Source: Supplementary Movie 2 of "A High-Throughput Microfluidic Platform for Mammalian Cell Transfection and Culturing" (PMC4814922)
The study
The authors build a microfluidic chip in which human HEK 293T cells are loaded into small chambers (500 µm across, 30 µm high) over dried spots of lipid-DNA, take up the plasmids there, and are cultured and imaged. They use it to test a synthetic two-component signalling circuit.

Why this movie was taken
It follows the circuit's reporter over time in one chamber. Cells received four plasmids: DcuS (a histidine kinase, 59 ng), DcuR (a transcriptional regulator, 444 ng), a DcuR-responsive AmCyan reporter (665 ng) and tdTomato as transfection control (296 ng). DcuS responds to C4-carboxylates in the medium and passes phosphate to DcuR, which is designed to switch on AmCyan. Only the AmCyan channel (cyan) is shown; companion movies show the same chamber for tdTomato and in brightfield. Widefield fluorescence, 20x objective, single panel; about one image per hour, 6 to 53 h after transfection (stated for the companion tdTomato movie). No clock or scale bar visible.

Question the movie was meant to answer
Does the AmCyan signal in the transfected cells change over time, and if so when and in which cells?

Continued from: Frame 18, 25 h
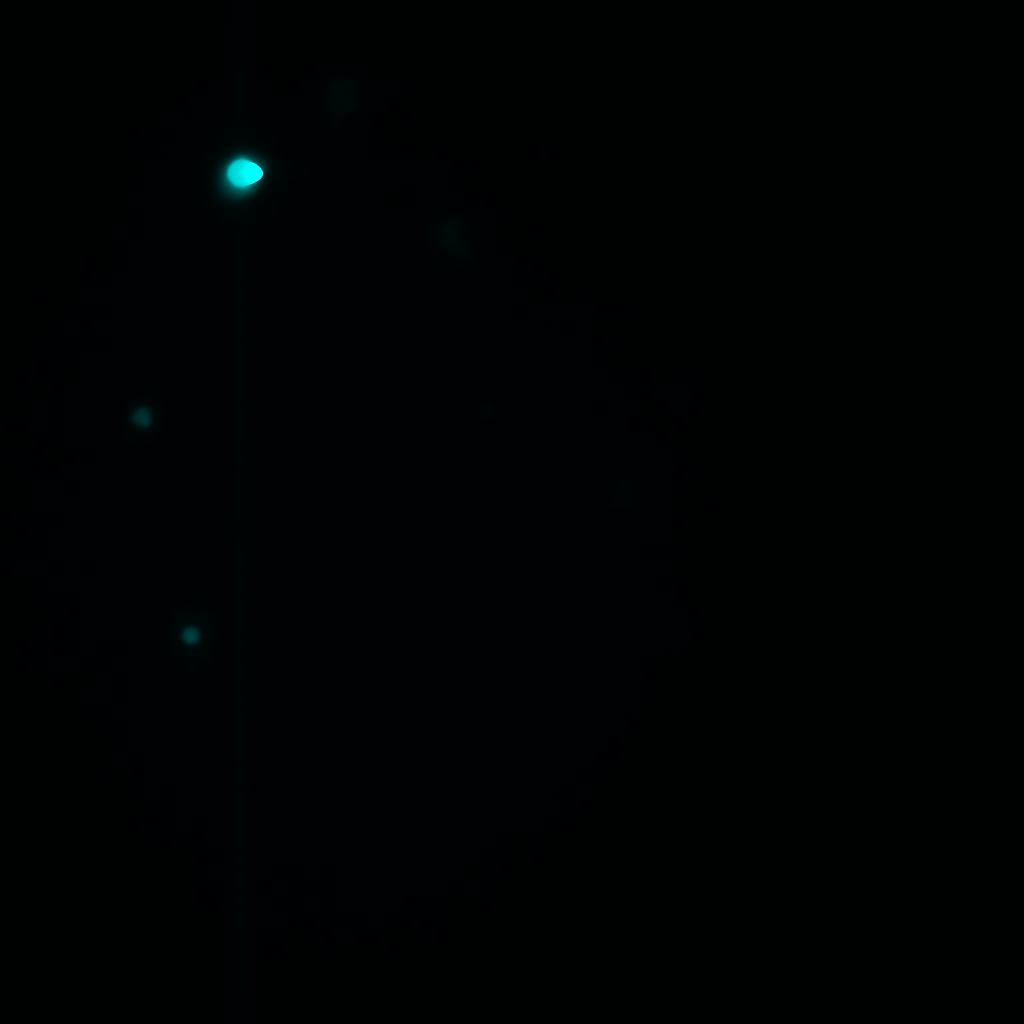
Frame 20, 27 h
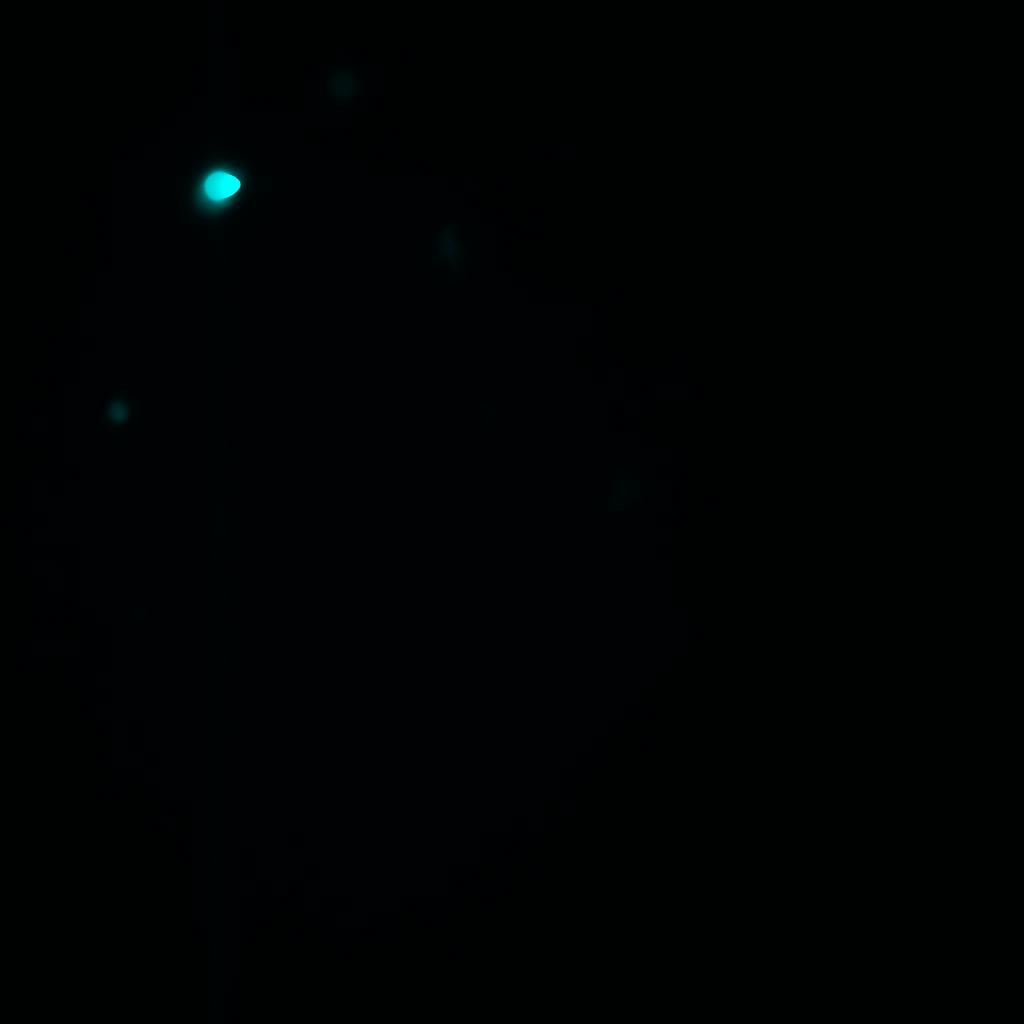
The third cell's output ends abruptly: it was clearly bright at 25 h, then absent at 26 h and still absent at 27 h, with no comparable spot appearing nearby. Its tdTomato disappears in the same step while that of a touching neighbour persists, so the cell or its contents were lost; circuit shut-off would have left tdTomato behind. It therefore probably lysed and released both soluble reporters, or detached and was carried away; fluorescence cannot tell which. The fall in both reporters at 25 h was probably the start of this failure.

Meanwhile, weak expression is slowly emerging elsewhere. The broad cells near the opening and to one side become slightly brighter, and another becomes visible by the far wall. The far-wall cell has been among the brightest in tdTomato for many hours, so its faint AmCyan is not explained by late arrival of the control plasmid; a poor share of circuit plasmids or slow build-up of DcuR is likelier. The second cell rounds up again without clear gain. The leading cell, still saturated, moves under one width, mostly away from its taper, which keeps a trailing attachment possible.

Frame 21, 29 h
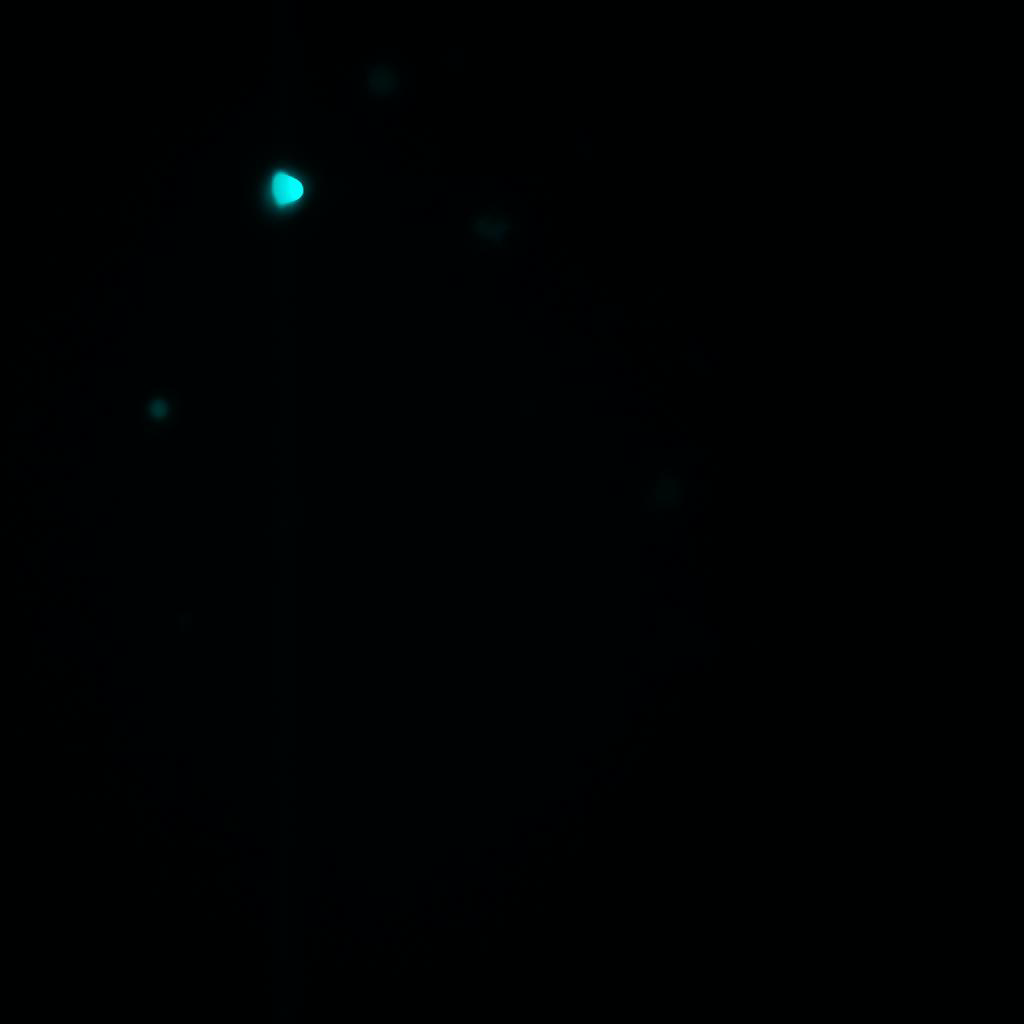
The circuit's output stays confined to the same sparse cells, with no new cell clearly switching on and no return of the third cell's signal. The second cell is about as bright as before and still compact, so any AmCyan synthesis is probably close to balancing loss. The weak expressers near the opening and to the side barely gain, but the one by the far wall rises by roughly a third, though still very dim. It looks rounder and the one to the side has changed outline, as living, reshaping cells might, though focus could do the same.

The dimmer cells all shift together by a similar amount, and so do the chamber walls in brightfield, so that movement is the field being displaced. Against them, the leading cell advances by about half a cell width and becomes roughly triangular, with a flattened rear and a shorter, blunter taper. It moves toward its taper this time, which weakens the trailing-attachment reading at 27 h. Changing contacts with the chamber surface or unseen neighbours would fit better. Its signal remains saturated over much of the cell, so its output still cannot be followed.

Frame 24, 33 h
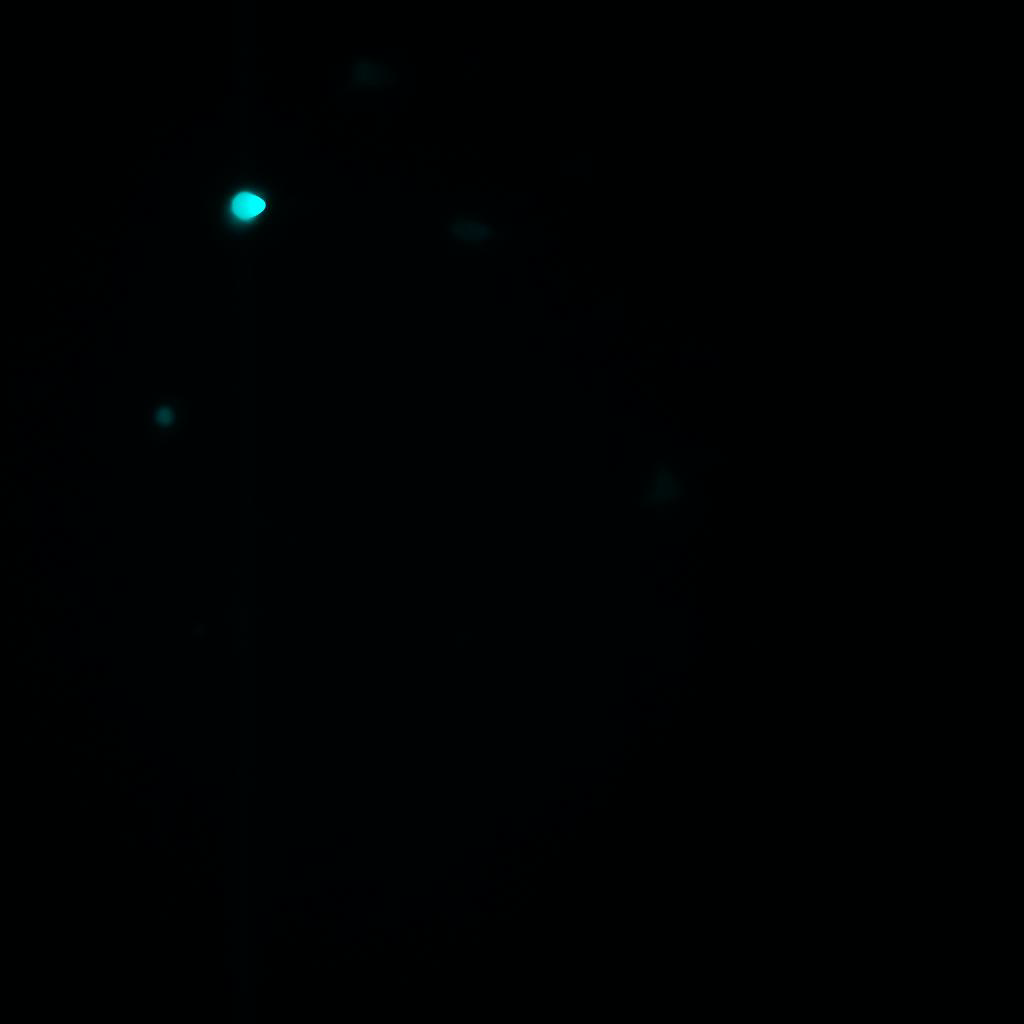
The circuit's output is nearly level in most cells, but one weak expresser is climbing: the cell by the far wall, still dim, raises its summed AmCyan by nearly 80% from 29 to 33 h. Its tdTomato has long been saturated, so this is a delayed rise of the circuit's reporter in a cell transfected early. The second cell stays compact and gains only a few percent, which supports AmCyan synthesis roughly balancing loss, or a stable pool left after synthesis has slowed. The cell to the side gains about a tenth and those near the opening hold. The third cell's signal has not returned, as expected if it lysed or was carried away.

The leading cell is still saturated, so its output remains unreadable. By 30 h it has lost the two corners of its flattened rear and become a compact teardrop, probably by releasing or retracting contacts there. It then moves about one cell width away from its taper, mostly in the last hour, so its reversals look more like local shifts in attachment than directed migration. The weak cell by the far wall turns from round to roughly triangular and the one to the side lengthens, consistent with living, spread cells.

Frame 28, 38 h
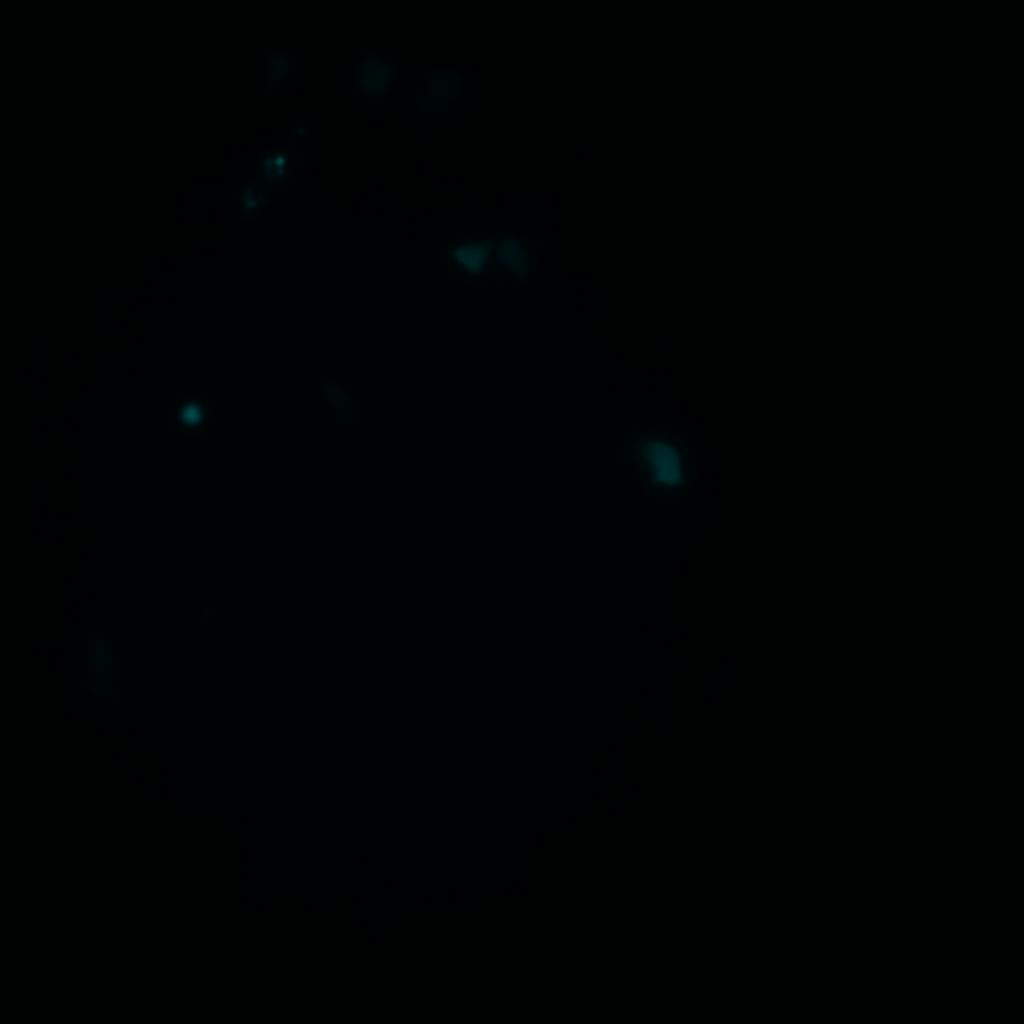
The brightest cell collapses abruptly while weaker cells raise their output. Still saturated, compact and tapered at 37 h, the leading cell has vanished by 38 h, leaving a dim string of specks within about two cell widths, extending toward the opening. Its tdTomato vanishes in the same step, so the cell or its contents were lost and circuit shut-off is excluded. It probably ruptured, leaving fragments or reporter aggregates; detachment that left pieces behind is also possible. Heavy expression may have stressed it, but that is a guess.

The cell by the far wall speeds up, its summed AmCyan rising five- to sixfold from 33 to 38 h, and the one to the side roughly triples with its partner included, mostly from 36 h. That partner emerges beside it from 36 h and already carries brighter tdTomato, which supports its own onset rather than a division. A central cell and one near the opposite wall become faintly visible in both reporters almost together. Over the same interval, tdTomato-positive cells rise from about 25 to about 45, so much of this wave is general plasmid expression reaching detection and is not specific to the circuit. These rises began before the leading cell vanished and the background is unchanged, so display rescaling does not explain them.

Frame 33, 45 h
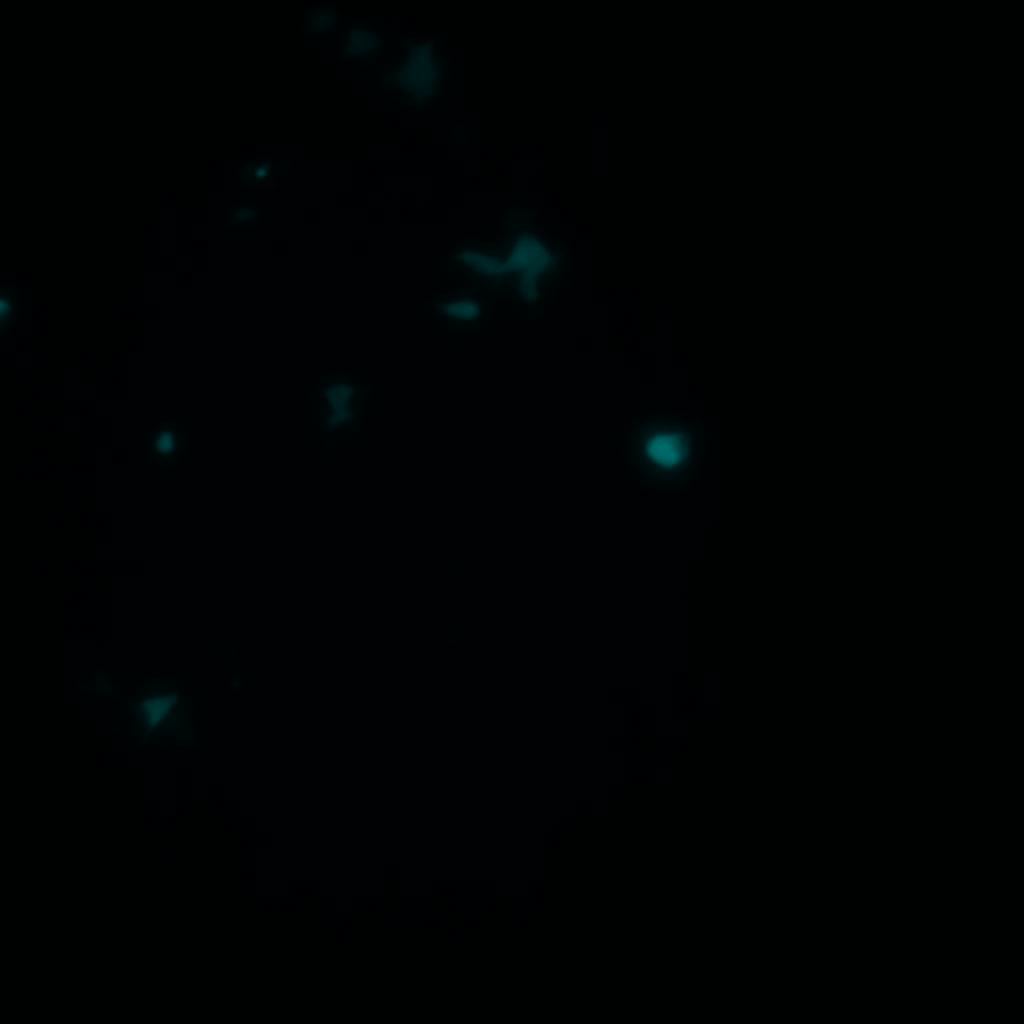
Late reporter expression is now the main trend, and it is carried by living, dividing cells: summed AmCyan in the chamber nearly triples from 38 to 45 h. The brighter of the paired cells rounds up by 40 h, becomes two elongated lobes by 41 h and has separated into two by 44 h, alongside its neighbour. tdTomato shows the same sequence, which fits mitosis with both reporters shared between the daughters. The neighbour looks three-lobed at 40 h and round at 41 h in both reporters, so it may bleb, reshape or overlap another cell, but no lasting division follows. It brightens independently, supporting its own onset.

The cell by the far wall becomes the strongest expresser. Its peak nearly doubles at 41 h as it rounds up, mostly by stacking reporter, since its summed signal rises only about a quarter; further gain to 44 h shows continued synthesis. It stays compact without dividing. Its tdTomato was saturated some thirty hours earlier, so late nuclear entry of the control plasmid cannot explain its lag; slow build-up of DcuR or few circuit plasmids could. The central cell and one by the opposite wall gain both reporters together, as late-arriving or late-expressed DNA would give. A signal at the field edge may be a cell moving in.

The second cell fades slightly, so its small rise by 38 h did not last. The leading cell's remnants mostly fade to one speck, as expected of debris.

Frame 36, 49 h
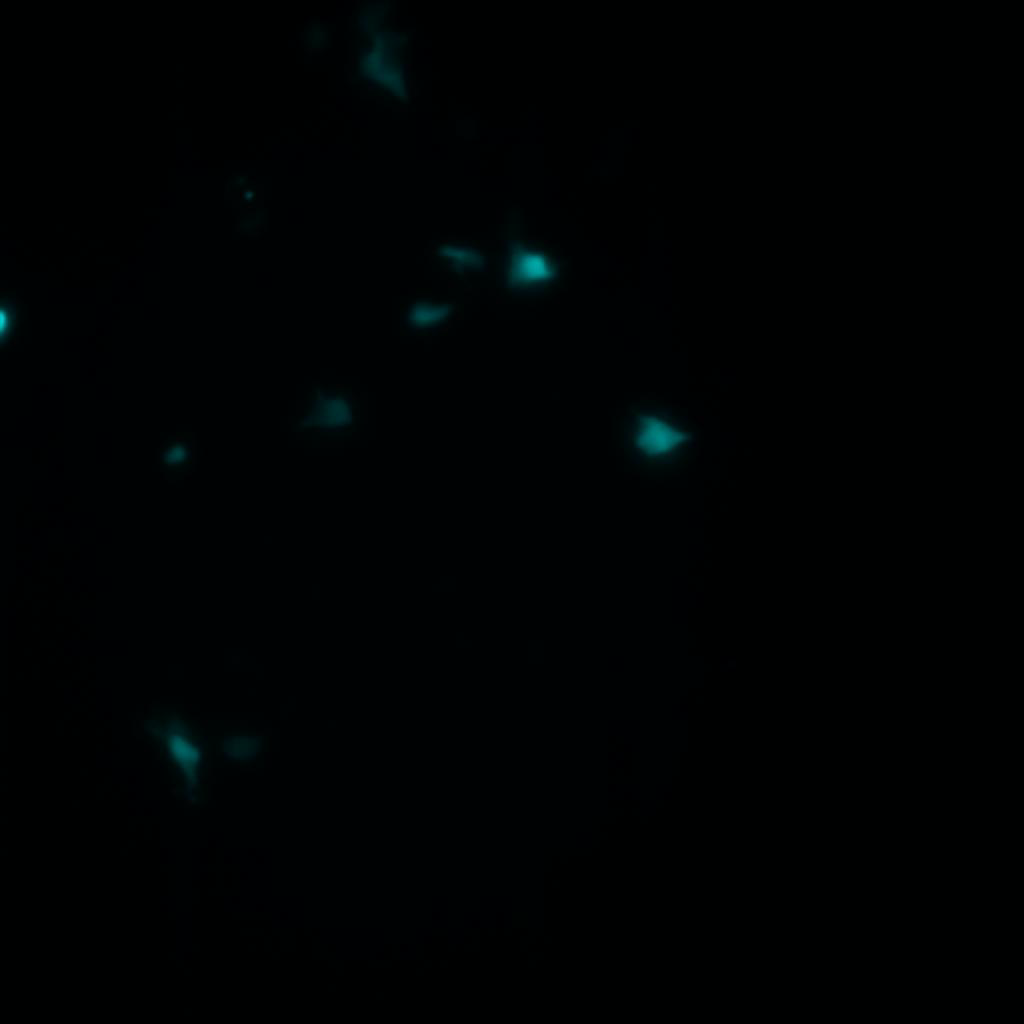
Late AmCyan accumulation continues, most clearly in the undivided neighbour of the two daughter cells. At 45 h it is dim and branched and touches one daughter. It separates by 46 h, brightens while still spread, and by 49 h has drawn into a compact body with a dimmer skirt. Contraction stacks reporter in the light path, so the last jump overstates synthesis, but the earlier gain suggests real accumulation. The daughters stay dimmer and change shape independently, supporting completed division.

The strong expresser by the far wall spreads again from 46 h, extending corners without losing brightness. Its earlier rounding was therefore reversible, and its reporter load has probably grown. The cell farthest from the opening brightens and extends thin processes, while a faint neighbour appears beside it from 46 h, probably another late or low-dose expresser.

The second cell and the dead leader's speck do not brighten, which argues against a general illumination increase. The bright edge signal at 49 h may partly reflect a cell entering view.

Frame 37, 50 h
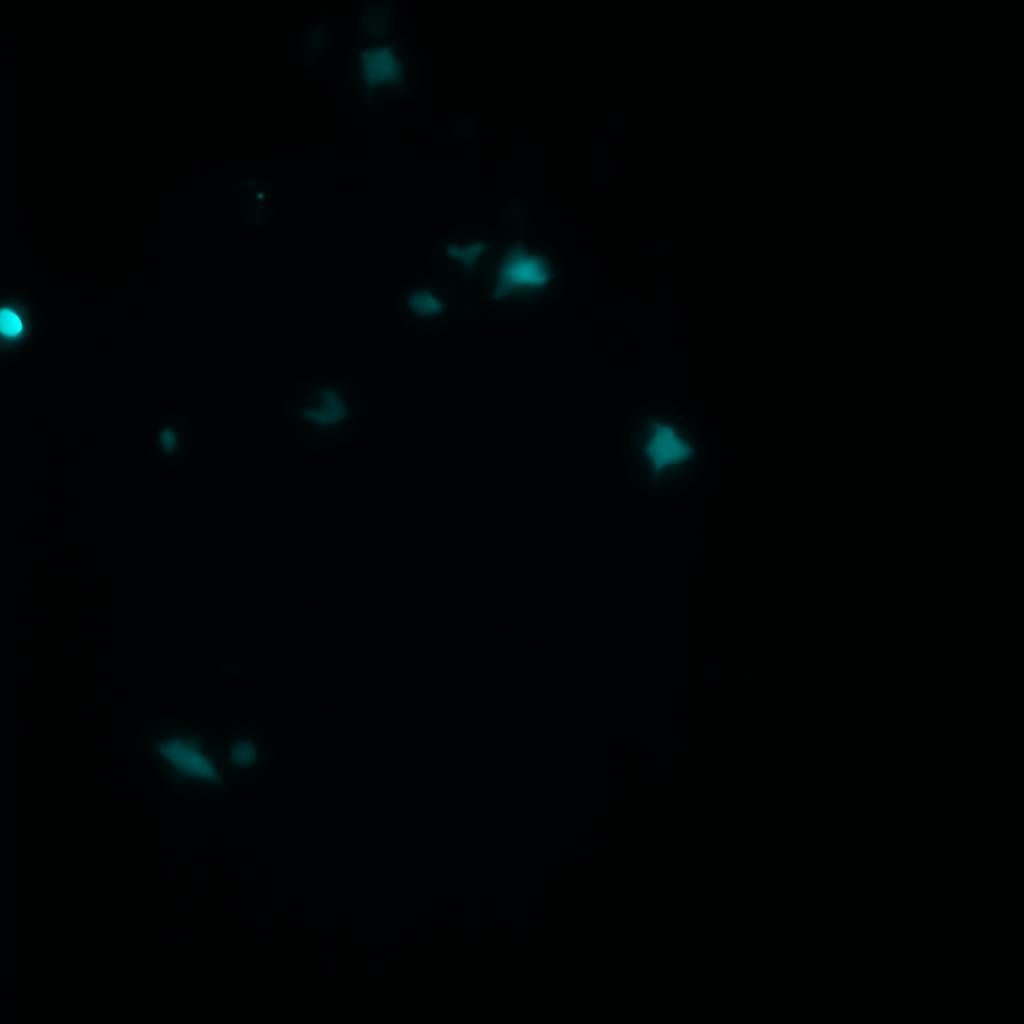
AmCyan keeps accumulating across the late expressers, while a strong expresser enters view. Leaving that edge cell out, summed AmCyan in the chamber rises about a tenth since 49 h, most in the cell farthest from the opening and the group around the daughters. The signal at the field edge now resolves into most of a compact, rounded cell at display saturation. The chamber walls do not shift in brightfield, so this cell moved itself or was carried by neighbours. Its AmCyan accumulated out of sight, so its onset time and current synthesis are unreadable. Its tdTomato is only moderate, the reverse of the far-wall cell, so the ratio of the two reporters differs widely between cells, probably through unequal plasmid shares.

Shape changes add to the local brightness differences. The undivided neighbour spreads again and extends a process toward the daughters, so its contraction at 49 h was brief. The cell farthest from the opening becomes a broad spindle without its bright core, while its faint companion contracts into a brighter disc. Rounding alone could brighten that companion, through detachment, stress or approaching mitosis. The central cell becomes crescent-shaped; its dark notch could be a vacuole, a reporter-poor nucleus or simply an indented edge. The far-wall cell extends more corners with little gain.

